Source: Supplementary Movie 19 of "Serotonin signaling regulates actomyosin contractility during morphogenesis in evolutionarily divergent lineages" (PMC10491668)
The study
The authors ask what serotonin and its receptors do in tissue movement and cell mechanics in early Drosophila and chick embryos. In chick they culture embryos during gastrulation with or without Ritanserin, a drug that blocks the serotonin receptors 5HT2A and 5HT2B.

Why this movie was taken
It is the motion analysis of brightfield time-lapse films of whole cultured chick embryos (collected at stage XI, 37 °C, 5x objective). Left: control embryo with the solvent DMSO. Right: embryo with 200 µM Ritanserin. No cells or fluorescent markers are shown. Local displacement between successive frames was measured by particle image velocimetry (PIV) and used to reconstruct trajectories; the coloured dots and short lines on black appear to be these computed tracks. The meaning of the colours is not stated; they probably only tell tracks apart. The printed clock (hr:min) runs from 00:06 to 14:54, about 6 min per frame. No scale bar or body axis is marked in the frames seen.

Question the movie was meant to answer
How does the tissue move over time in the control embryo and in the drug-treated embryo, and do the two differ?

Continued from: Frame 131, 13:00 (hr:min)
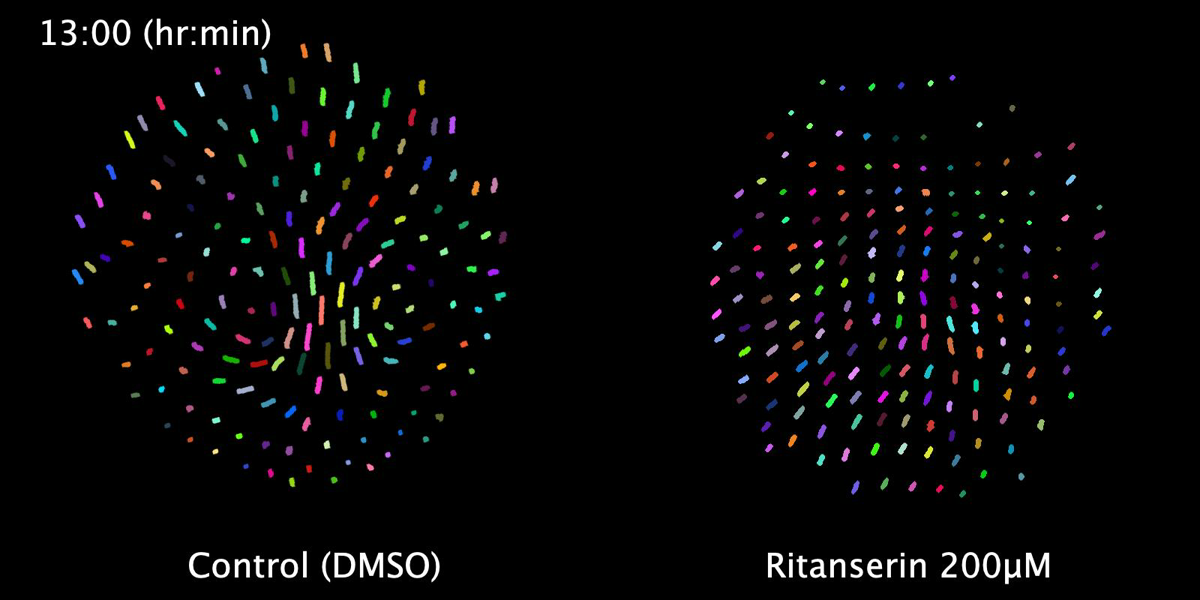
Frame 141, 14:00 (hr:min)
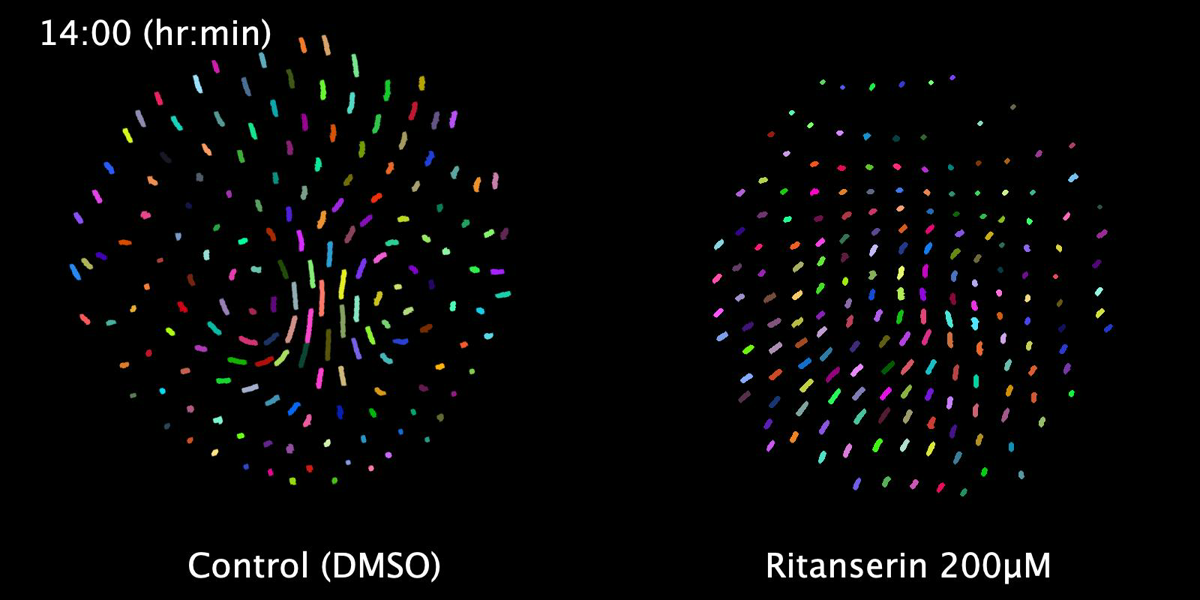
The control epiblast now circulates on both sides of its axis, so the weaker flank is catching up. There, tissue leaving the front of the axial band turns outward, tissue beside the rear runs inward and bends forward, and patches between them hardly move, as expected around a vortex centre. On the stronger flank, the backward and inward path also curves more smoothly around a slow core. The two vortices remain unequal, and return flow along the outer side of the weaker one is still faint. The axial band still accelerates, by about a fifth to some 110 µm per hour, so the flow is gaining speed as well as order. Sustained intercalation in the streak probably drives this, with lateral epiblast yielding like a fluid, while the front margin spreads faster.

The treated embryo keeps its broad, slanted movement, with longer trails on one posterior flank but no narrow band or turning. Its opposite margin is still, and in the brightfield film its outline is drawing in. With the control's pattern now nearly bilateral, the missing features in the treated embryo are coordinated circulation and outward growth of the disc, not motion itself; delayed development or poor condition could still explain it.

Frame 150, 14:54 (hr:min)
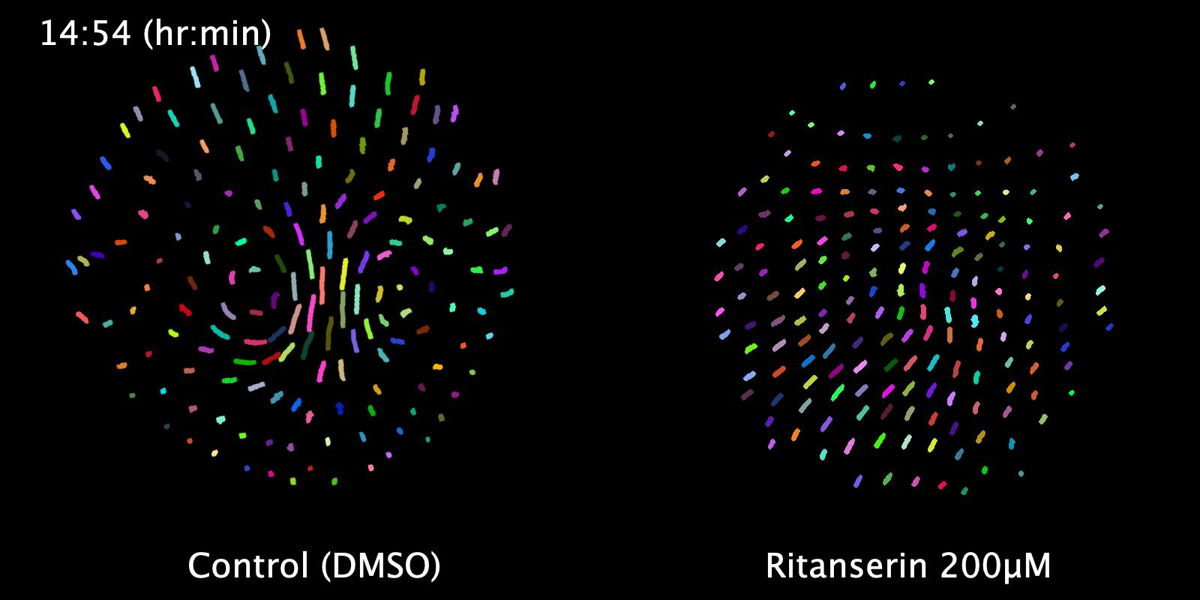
The control epiblast now closes a vortex on its stronger flank: around a nearly still core just beside the streak axis, tissue moves forward along the axis, turns outward, slips back and runs inward again, with the front and outer turns curving more clearly than an hour ago. The other flank still circulates less completely. The axial band no longer accelerates, holding a little over 100 µm per hour, so the streak's drive has probably reached a near-steady pace while the fluid-like epiblast recirculates around it. The front margin spreads at its fastest yet.

The treated embryo keeps its slightly quicker movement on one posterior flank. That flank runs obliquely inward while the other side hardly moves across the axis, so the tissue shears and also narrows a little, by about 1% per hour against about 5% in the control. This is weak, one-sided convergence without a narrow axial band or circulation; a late start remains possible.

Over the movie, Ritanserin therefore coincides with loss of strong convergence and circulation, not of motility, and with a disc that shrinks while the control's expands. Weak or misoriented myosin-driven intercalation is one explanation; early edge retraction, poor attachment, stage differences or off-target effects at 200 µM could contribute.

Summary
The early chick epiblast is a connected epithelium that behaves like a slow fluid. From other work, myosin II-driven cell intercalation narrows and extends the streak-forming region, the rest of the sheet circulates around it, and edge cells attached to the vitelline membrane crawl outward (PMC7511600, PMC9490332).

The control margin was spreading by about 03:30, while the interior stayed nearly still. A hint of axial advance appeared around 08:00 and a convincing band by 09:36, which sped up to about 110 µm per hour by 14:00. By 12:00 tissue beside the rear of this band flowed toward the midline, tissue ahead fanned outward, and return flow had begun on one flank. By 14:54 that vortex was nearly complete, the other less so.

The treated embryo moved earlier. One stretch of its outer, extraembryonic edge pulled inward during the first two hours and dragged the sheet behind it; the movement then decayed until about 08:00, and quickened slightly after 12:00 along slanted, nearly parallel paths. Its opposite margin moved outward at first but had nearly stopped by about 11:00. No narrow axial band or vortices formed.

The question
The movie answers partly. It shows clearly that these two embryos move differently: the control goes from near stillness (03:30, 08:00) to convergent axial flow (12:00) and bilateral, unequal circulation (14:54), while the Ritanserin-treated tissue moves early, then creeps with only weak convergence (about 1% per hour across the axis at the end, against about 5% in the control) and no rotation. Tissue movement itself is not abolished.

It does not show why. Weak or misoriented intercalation under 5HT2A/2B block is my inference, since cells, myosin and receptors are not visible. In the brightfield film behind this analysis the treated disc shrinks from about 11.3 to 9.8 mm² and its rim becomes ragged, while the control grows from about 10.2 to 13.3 mm², so failed attachment or general damage at 200 µM could contribute. A second pair in the study, at 50 µM, also lacks a strong axial band in the treated embryo, which makes a single bad embryo less likely. Its control already turns in vortices at about 06:00, however, so start times vary by hours between controls and delay remains hard to exclude.

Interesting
First, the control margin spreads for hours before the interior flows, and the treated margin stops spreading. Edge crawling may therefore be insufficient to start streak flow. In other work chick embryos gastrulate even when this expansion is blocked (PMC12137940), so a failing edge alone should not abolish the streak. Fairly sure of the timing, unsure whether 5HT2 signalling acts at the edge. Test: confine the margin, with and without Ritanserin, and measure interior flow and edge speed.

Second, the treated embryo's early inward surge starts at the outermost rim, passes inward and decays. A strained or poorly attached edge letting go explains this best; low-to-moderate confidence that it is unrelated to the receptors. Test: repeat with many stage-matched embryos, use laser cuts to measure tension, and track membrane-labelled cells for neighbour exchanges.

Third, the control's two vortices mature unequally, one flank leading. Other work reports that chick polonaise flows become stronger on the right side (PMC11831138), so this may be real left-right asymmetry, but left and right are not marked here and mounting or tilt could mimic it. Fairly sure of the asymmetry in this embryo, unsure of its cause. Test: compare flank circulation across embryos of known orientation, and map phosphorylated myosin.

